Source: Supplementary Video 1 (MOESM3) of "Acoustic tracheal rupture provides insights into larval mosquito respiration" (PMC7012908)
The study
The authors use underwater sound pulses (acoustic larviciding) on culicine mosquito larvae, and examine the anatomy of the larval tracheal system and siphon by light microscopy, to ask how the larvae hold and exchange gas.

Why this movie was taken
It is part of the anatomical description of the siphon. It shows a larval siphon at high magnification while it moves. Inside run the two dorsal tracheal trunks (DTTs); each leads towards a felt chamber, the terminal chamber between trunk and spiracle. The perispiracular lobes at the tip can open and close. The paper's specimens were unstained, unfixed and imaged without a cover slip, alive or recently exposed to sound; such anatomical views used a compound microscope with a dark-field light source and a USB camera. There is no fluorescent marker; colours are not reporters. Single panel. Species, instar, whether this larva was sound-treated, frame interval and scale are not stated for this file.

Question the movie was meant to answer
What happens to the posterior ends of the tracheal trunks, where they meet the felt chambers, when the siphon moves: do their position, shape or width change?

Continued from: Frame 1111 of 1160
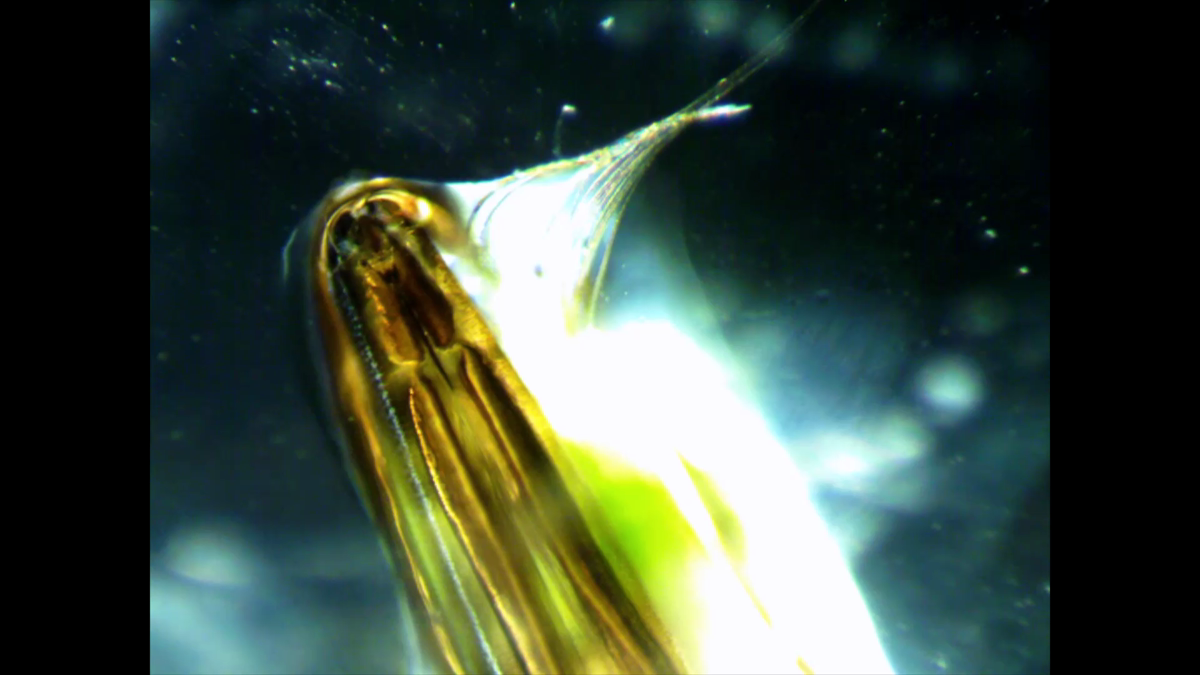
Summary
The culicine siphon is a stiff breathing tube. In culicines generally, air passes from the spiracles through the felt chambers into two dorsal tracheal trunks, which taenidia brace against collapse. The file is really about fourteen camera views, each held for roughly 84 frames, so motion between views is unseen. In the views before frame 249 the siphon looked at rest. By the view at frame 249 it had swung roughly forty-five degrees while nearby debris stayed put, probably flexed by posterior abdominal muscles, though an outside push is possible. The junctions were readable again by frame 427, with the strand-side trunk almost touching its chamber. From then until about frame 841 both trunks slid toward the siphon base, away from chambers that stayed put. The slide slowed and stopped, then held to frame 1111. Meanwhile the siphon crept back only two to three degrees. No rhythmic pumping, collapse or lobe opening was seen. The real interval between views is unknown, so speeds cannot be given.

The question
The movie answers much of it. Position: after the swing both trunk ends moved along the siphon relative to their chambers, by about half a trunk width on the strand side and about a third on the other; compare frames 427, 505, 673, 841 and 1111. A pale gap opened on the strand side. Shape: the ends drew slightly together and the strand-side end looks more tapered. Width: the trunks did not measurably narrow at most levels; outer and inner walls shifted together, and the tapered look comes mainly from the naturally narrower end coming clear. Chambers, siphon wall and banded strand kept their places, so this is motion inside the siphon; roll could add only to the sideways part. What happened during the swing itself (frames 181 to 250) was not captured. One slide, in one larva, does not show its cause or whether it reverses.

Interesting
1. The slide involved both trunks and soft tissue inside the wall, came after the swing and slowed steadily. The swing may have pushed the contents tipward, and they may then have settled back: a tapered trunk end beside a pale gap was also present before the swing. A steady pull from the body is an alternative. Confidence is high for the movement, low for the cause. Test: record continuously during repeated flexions, and bend freshly killed larvae passively.

2. The pale gap is probably a stretched, flexible neck or exposed tissue. Gas receding inside a fixed tube fits less well, because the trunk's outer wall moved with its end. Confidence is moderate. Test: image the gap in focus stacks or by X-ray microtomography, and add a dye to the water to check for entry.

3. A cross-banded strand runs to the tip and stayed with the chambers and wall while the trunks slid past it. It may be a fine, taenidia-ringed trachea or a resting muscle serving the spiracular apparatus. Confidence is high that banding is present, low on identity. Test: use polarised light and phalloidin staining for muscle, and stimulate lobe closure to see whether the strand shortens.

